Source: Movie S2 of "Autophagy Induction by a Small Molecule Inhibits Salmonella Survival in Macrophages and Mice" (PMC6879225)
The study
The authors infect cultured cells with Salmonella enterica serovar Typhimurium and test what a small molecule, D61, does to the interaction between the bacteria and their host cells.

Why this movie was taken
It is one of a pair comparing D61 with vehicle over time. RAW 264.7 mouse macrophage-like cells were infected with stationary-phase Salmonella carrying a chromosomal sifB::GFP insertion, and D61 (10 µM) was added 2 h after infection. Green is bacterial GFP; grey is the transmitted-light image of the cells. Single panel, 26 frames. The printed clock runs from 0 to 12 hours, so frames are probably about half an hour apart; the paper does not say what event 0 marks. Scale bar 20 µm.

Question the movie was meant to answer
How does the bacterial GFP signal in the macrophages behave over time when D61 is present?

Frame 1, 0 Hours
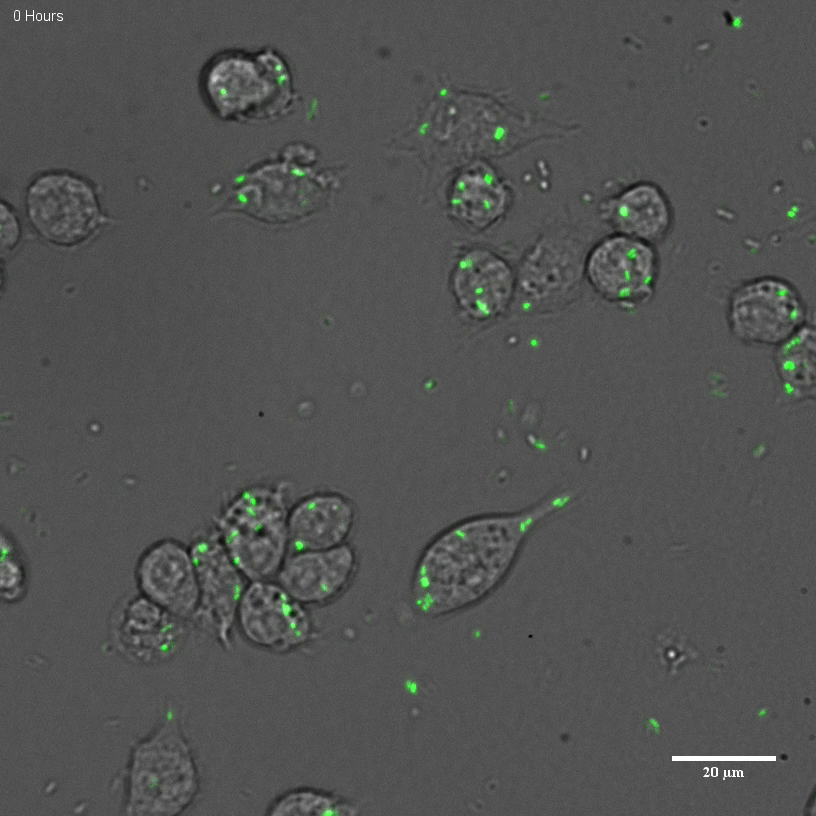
RAW 264.7 macrophages engulf Salmonella into phagosomes, which they normally acidify and load with antimicrobial peptides, oxidants and hydrolases. Salmonella is known from other work to sense this acidic, nutrient-poor compartment, switch on its SPI-2 genes through the SsrA/SsrB regulators, and remodel the vacuole with secreted effectors so that it can replicate. sifB encodes one of those effectors, so sifB::GFP brightness depends on both bacterial number and the promoter's activity. Because GFP is stable, lost signal could mean killing and degradation, dilution or escape from focus, while rising signal could mean growth or induction. The experiment asks whether D61 tips this contest toward the host.

At clock 0 the infection is established but light. Most macrophages hold one to several separate puncta or short rods, the size of single bacteria or small clusters, and none is packed with them; a few show no signal. The bacteria often lie near the cell margin or in the elongated cell's tail, though a single plane cannot prove that each is internal. Fluorescent bacteria also lie between cells, so GFP alone does not mark an intracellular bacterium; stationary-phase growth may have induced some expression beforehand. The macrophages, rounded or spread with processes, mostly have intact outlines, so the hosts appear largely viable.

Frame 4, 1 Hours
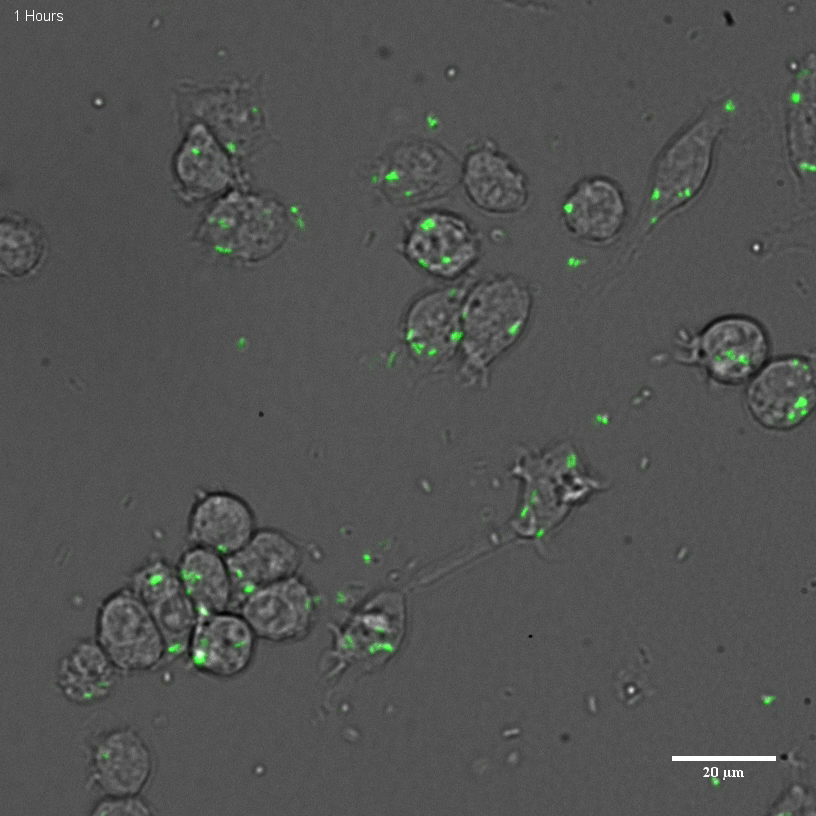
The macrophages are still behaving like live, cycling cells, and their divisions are now redistributing the bacteria. One spread, infected cell rounds up and is then replaced by two adjacent cells, as expected of mitosis. One presumed daughter keeps most of the puncta, while the other shows almost none in this plane. In the clustered group, a swollen round cell likewise gives way to two smaller ones, probably another division. The elongated cell has also become two ruffling cells joined by a long, thin strand, each carrying bacteria. This could be a late division bridge, but no rounded stage was caught, so separation of overlapping cells remains possible.

Salmonella-containing vacuoles are probably split by position rather than counted out, so a host cell can lose bacteria without killing any. Overall, the GFP signal neither clearly rises nor falls: bacteria remain in separate puncta or small clusters, with no packed cell. That fits early infection and does not yet reveal a D61 effect.

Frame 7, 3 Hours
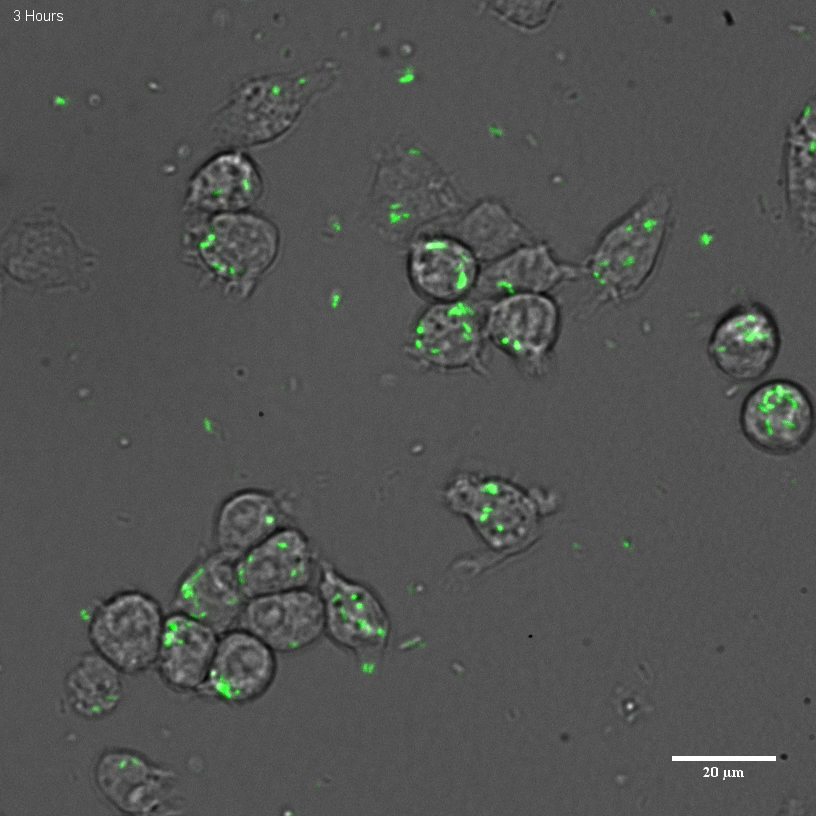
The bacteria are persisting and, in a few macrophages, probably beginning to multiply. The lower cell of the rounded pair now holds a crowd of distinct rods where it had a few clusters, and two touching cells in the central group carry more and brighter signal. GFP-positive area across the field has grown by about 40% since 1 h, although neighbours keep only a few puncta or none, so the increase is uneven. Replication in some vacuoles would explain the added rods. sifB induction could add brightness, and rounding can also bring more bacteria into focus. No general loss of GFP suggests D61-dependent clearance yet.

The two strand-linked macrophages flattened until their outlines nearly vanished, then contracted again as separate, GFP-containing cells, one against the large cluster. Their separation fits a late division bridge without proving it. While they were flat, their bacteria seemed to lie on bare substrate, so a bacterium that looks extracellular can still sit inside a host spread too thin to see. The cells' spreading and recontraction show an active actin cytoskeleton, hence live hosts.

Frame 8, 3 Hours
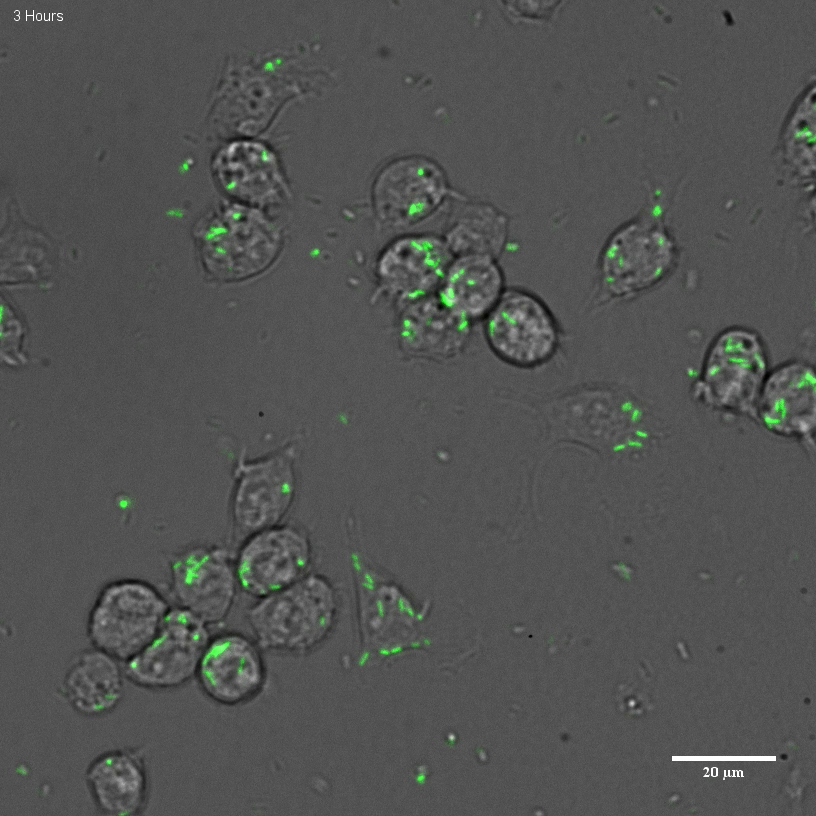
The macrophages are spreading and crawling again, and their flattening shows that much of the clumped GFP came from separate bacteria. The cell beside the large cluster pulls into a thin triangle, its blurred puncta now about a dozen distinct rods, many lined along its edges. The other former strand-linked cell has probably become the nearly transparent cell that carries about six rods at one side. Such scattering fits reports that Salmonella vacuoles often divide with their bacteria, but vacuole membranes are not visible here. Edge alignment may simply reflect how little room a stretched cell leaves around its nucleus.

Rod counts look higher in this cell and parts of the central group, suggesting modest replication, though thinner cells also bring more bacteria into focus. In the rounded pair, the crowded lower cell gains nothing clear while rods become more distinct in its neighbour, weakening my earlier replication reading there. The bacteria remain rod-shaped and bright, with no widespread clearance. Dim or GFP-negative rods between cells may be extracellular Salmonella with little sifB expression, or debris.

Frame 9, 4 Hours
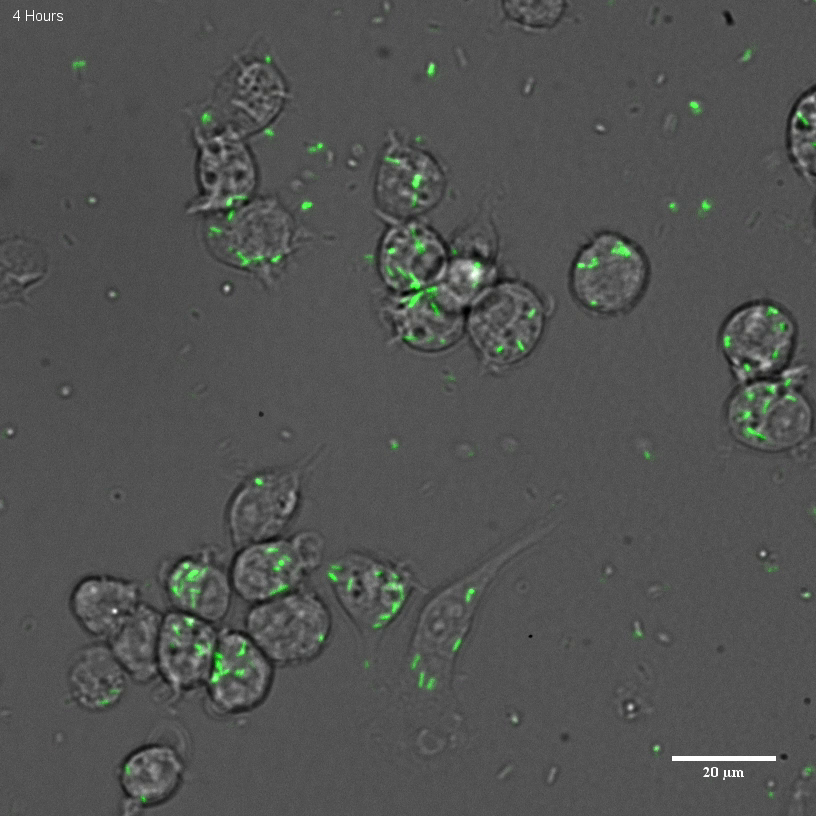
The macrophages keep moving and dividing while their bacterial load changes little. The nearly transparent cell has probably crawled toward the large cluster and become the spindle-shaped cell beside it, its long tail pointing back to where it lay. It still carries about half a dozen rods, and its triangular neighbour, now contracted, about a dozen. Such flat cells are the easiest to count, so replication there is slow or balanced by loss, although the match between cells is tentative.

In the large cluster, a rounded GFP-negative cell gives way to two smaller ones, probably by division, which adds hosts without visible bacteria. The solitary infected cell becomes a smooth sphere with its bacteria at the rim, perhaps entering mitosis. One small central cell turns compact and bright, which could mean death or squeezing by its neighbours.

More fluorescent bacteria now lie between cells. Release from hosts is possible, but so are settling into focus and extracellular growth. GFP-positive area is now about half as large again as at 1 h, most of it gained before this half hour, so there has been a modest increase but no packed host.

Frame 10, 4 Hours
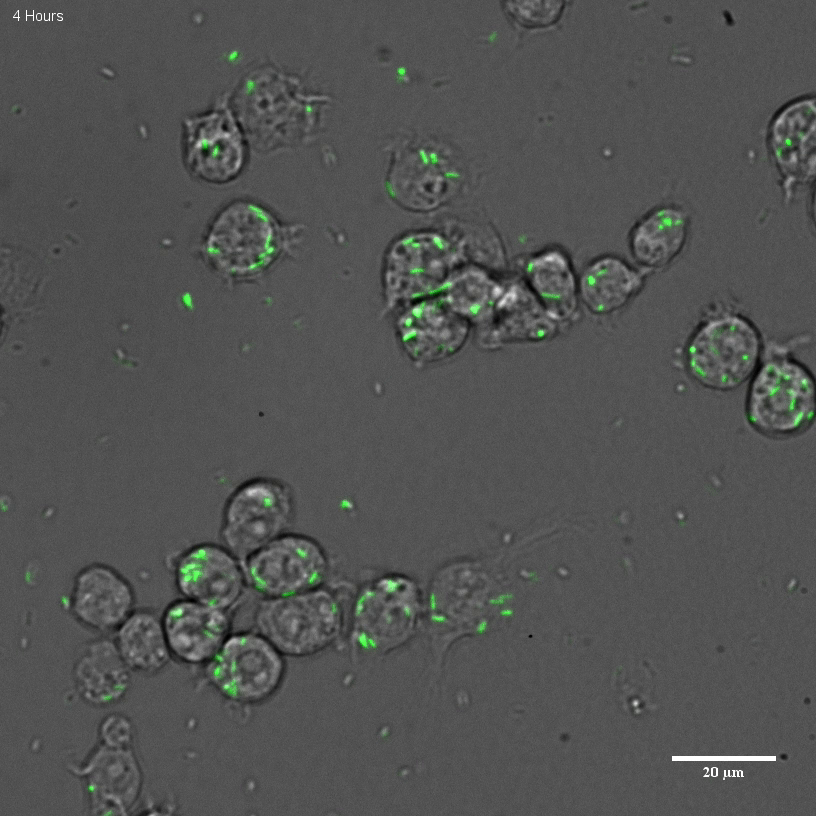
The macrophages are dividing, and division is splitting their bacterial load without obvious killing or growth. The solitary, smooth infected sphere has become two smaller cells joined by a short bridge, supporting the earlier suspicion of mitosis. Both presumed daughters inherited Salmonella: one has a bright cluster, the other about three puncta, consistent with the mother's separate clumps being divided by position. In the central group, a large cell with three rods is replaced by two smaller ones, one carrying two and the other one. This is probably another division, although crowding makes the lineage less certain. Such dilution lowers GFP per host even if every bacterium survives.

The small, bright central cell now has an ordinary texture and intact outline, so squeezing fits better than death. The spindle cell has drawn in much of its tail beside its neighbour and still holds about half a dozen rods. Fewer fluorescent bacteria lie between cells, so their earlier increase was probably drift or settling, not sustained release or growth.

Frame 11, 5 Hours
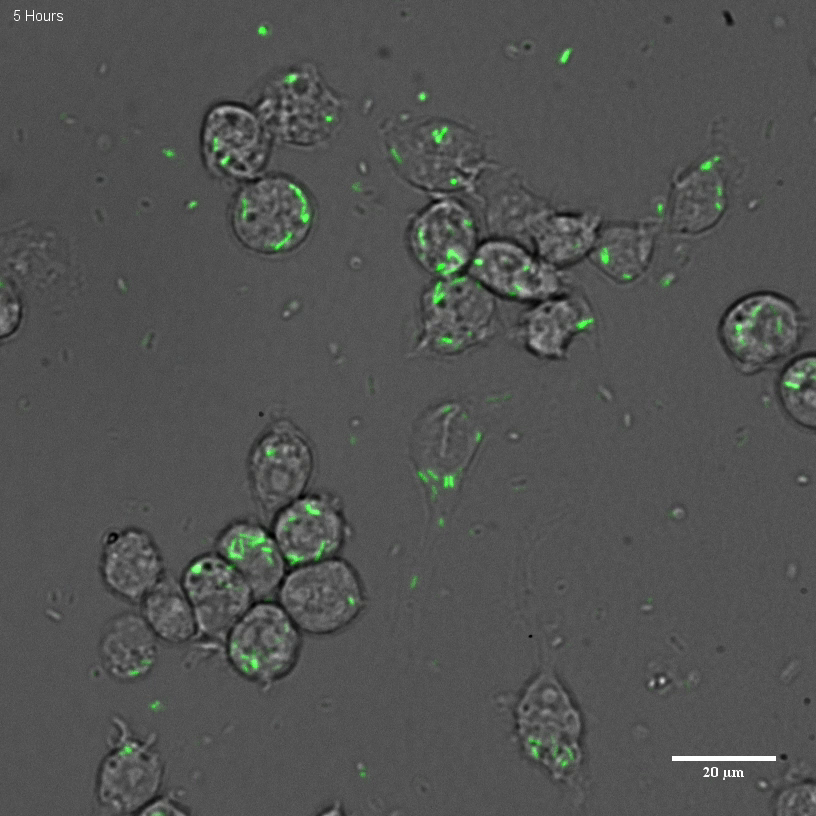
The macrophages are crawling apart and respreading while their Salmonella travel with them, still as separate rods. The two infected cells beside the large cluster have left it, one toward the central group and one the opposite way, both drawn out with thin trailing tails, as expected of actin-driven migration. Which is which is uncertain. The flatter one carries about eight rods, mostly gathered near the base of its tail, and the other a small cluster at the end opposite its tail. Their combined load is not obviously different, which argues against rapid growth or clearance.

The two presumed daughters have lost their visible bridge and flattened, fitting completed cytokinesis. The bright cluster in one now resolves into several puncta along its edge, so it was probably separate bacteria rather than one packed vacuole. In the large cluster, one cell shows a clearer tangle of rods, where slight replication or better focus could explain the change. Elsewhere, GFP neither fades generally nor fills any macrophage.

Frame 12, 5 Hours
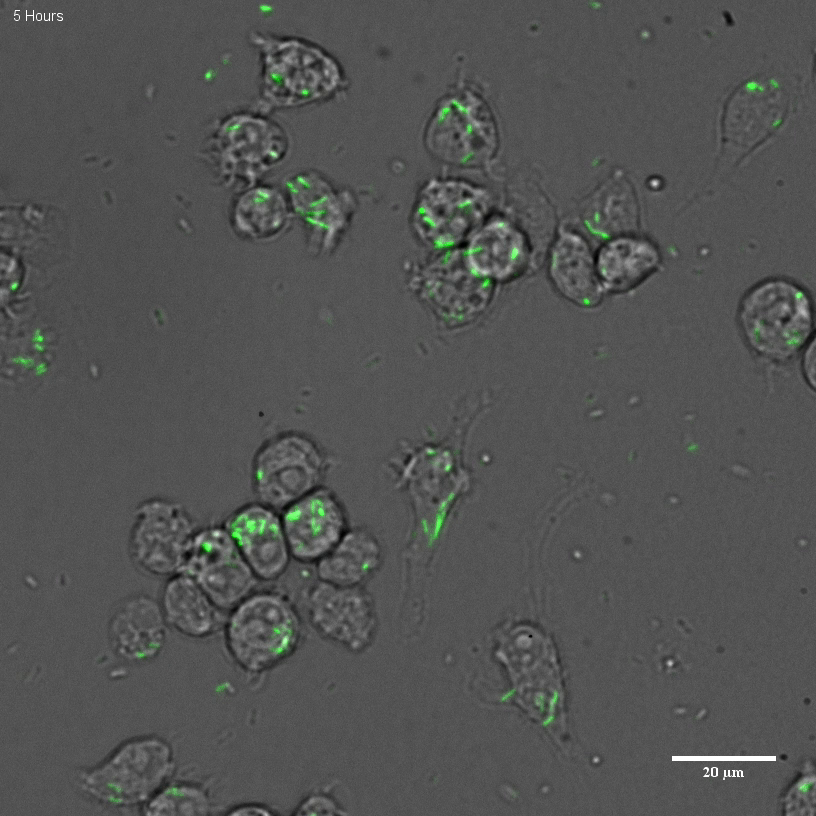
Macrophage division is again sharing out Salmonella unevenly. In the upper group, the smooth, round host with many rods along its rim has been replaced by two smaller touching cells, so it was probably in mitosis. One presumed daughter carries about half a dozen distinct rods, the other only a small cluster. In the large cluster, a cell with one peripheral bacterium likewise gives way to two, only one of them visibly infected. Inheritance by position can therefore produce a bacterium-free macrophage without killing.

The flat migrating cell has contracted and ruffled, and its rods now line up along the base of its tail. Narrowing cytoplasm could force this alignment; microtubule-based vacuole transport is another possibility. Its bright streak probably combines neighbouring rods rather than one filament.

Two neighbours in the large cluster show denser, brighter GFP, consistent with local replication or sifB induction, though focus and overlap could contribute. The opposite is happening in the upper cell of the rounded pair. It stays whole and round, yet holds only about a third of its 3 h signal, in fainter spots. Killing, lower sifB expression or focus could explain this fading; division cannot, because none is seen there.

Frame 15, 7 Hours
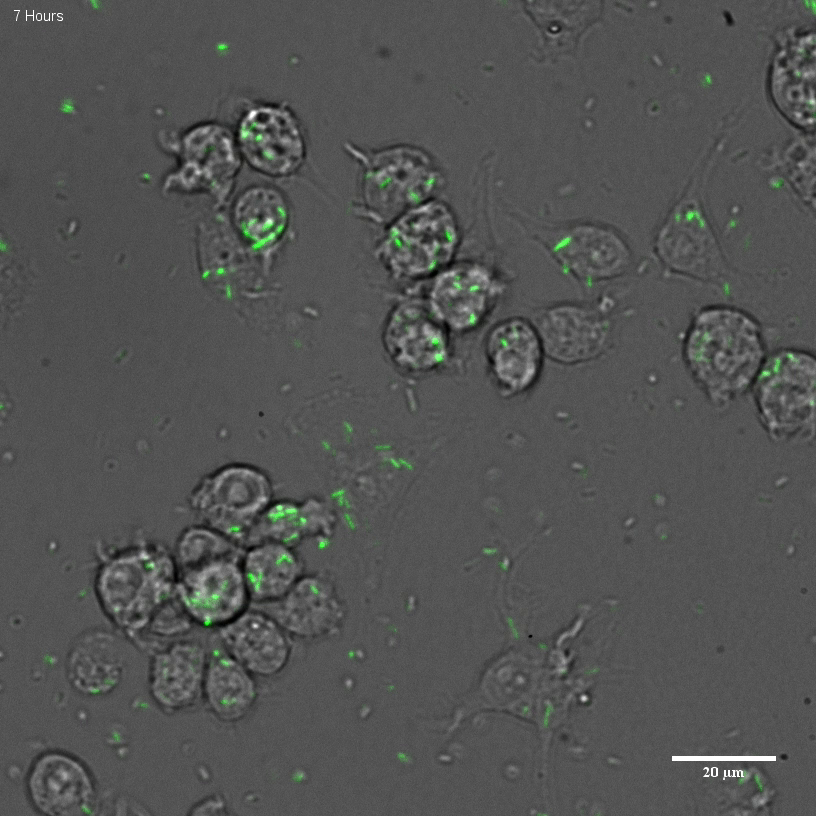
The macrophages are diverging: some lose most of their Salmonella GFP, while others keep and rearrange it. In the central group, the lowest host, which held several bright rods, now shows one or two bright spots among faint specks. The upper cell of the earlier rounded pair also carries only faint specks. Neither is seen to divide, so killing or falling sifB expression is more likely than dilution, although bacteria at cell contacts could have been the neighbour's. The second host that left the large cluster spreads thin, and its signal roughly halves.

In the migrating cell, most rods shift from one tail base to the opposite process, string out almost single file, then scatter as about ten separate rods when the cell flattens against the cluster. The earlier streak was therefore several bacteria, and net growth there is slight. Vacuoles carried by cytoplasmic flow or microtubule motors could explain the shift, although neither is visible.

In the large cluster, one GFP-dense host rounds up and gives way to two smaller infected cells, probably daughters sharing its load. A large, smooth neighbour with few bacteria is likewise replaced by two lightly infected cells. Dense local GFP persists, so the loss is not general.

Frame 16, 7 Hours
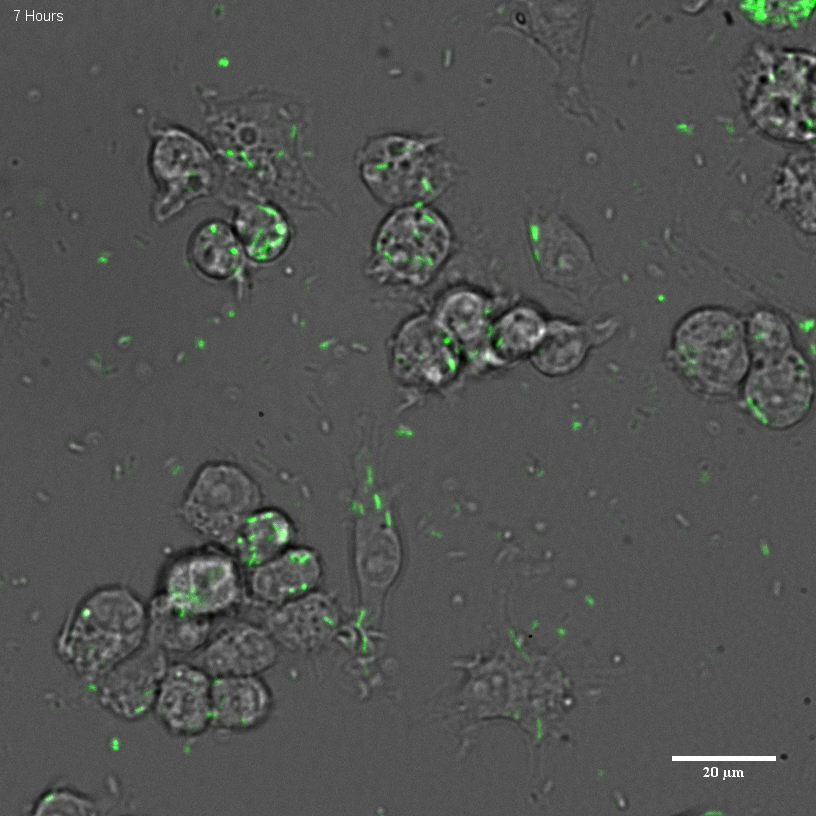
The Salmonella load now looks strongly heterogeneous: one macrophage entering at the field's upper edge is packed with bright GFP, the first such host here. Extensive intracellular replication with sifB expression is the likeliest explanation, so at least one host can apparently become heavily burdened even if D61 is present. Its filling happened out of view, however, and neither its growth rate nor its viability can be judged. In the companion vehicle movie, several hosts are already packed at this clock time, so here it is the exception.

Followed hosts show no comparable outgrowth. The flattened cell beside the large cluster narrows into a spindle, its roughly ten rods now split between the two processes and mostly absent around the nucleus. Its changing shape and polarity again redistribute the bacteria with little net growth. Beside it, an infected, ruffled cell rounds up and its GFP looks denser, which compaction could explain without replication.

In the upper group, away from the packed host, one infected macrophage spreads and reveals separate rods, while a flat neighbour contracts into a sphere with its puncta. These are reversible shape changes rather than evidence of clearance or division.

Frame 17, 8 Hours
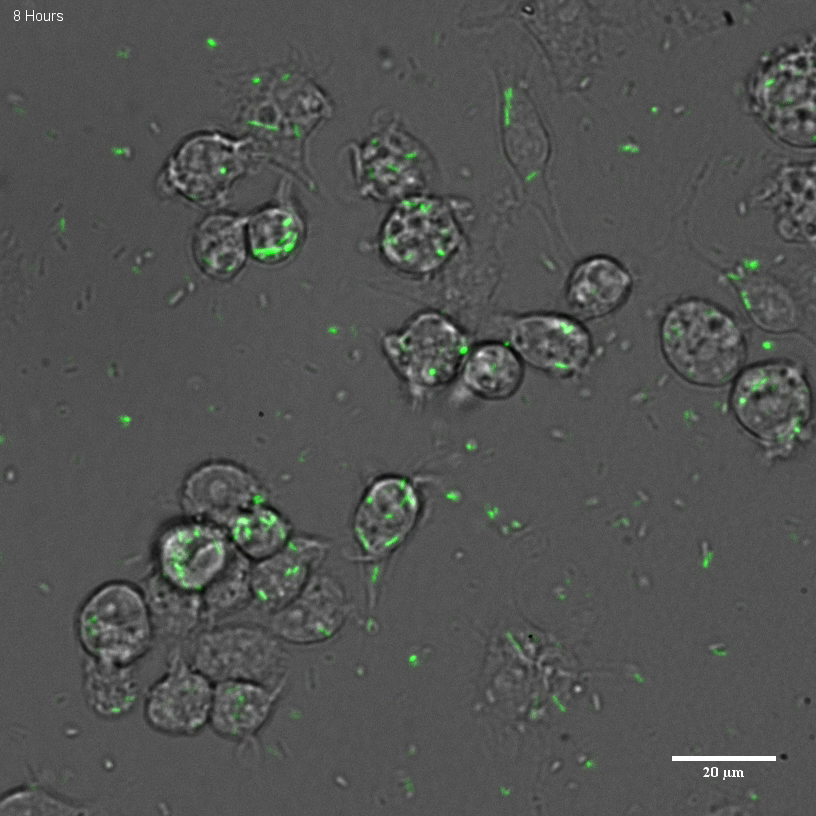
The infected macrophages are contracting and moving apart, and the Salmonella they carry are rearranged rather than multiplied. The spindle cell beside the large cluster draws in its processes and becomes a compact oval. Rods that were split between its two processes now mostly lie around the cell body, with at least one left in the thin tail. The total stays near the earlier ten, so there is still neither clear growth nor loss, and actomyosin contraction probably pulled the vacuoles inward with the cytoplasm.

The central group loosens into separate rounded cells, while the flat cell with a GFP streak elongates and has probably crawled away from it. In the large cluster, the GFP-dense host keeps its load around a clear central region, possibly the nucleus.

The packed host is no longer in view at the upper edge. It probably moved out of the field, and lysis cannot be excluded, so its disappearance is not evidence of D61-driven clearance. Several other hosts still hold bright rods.

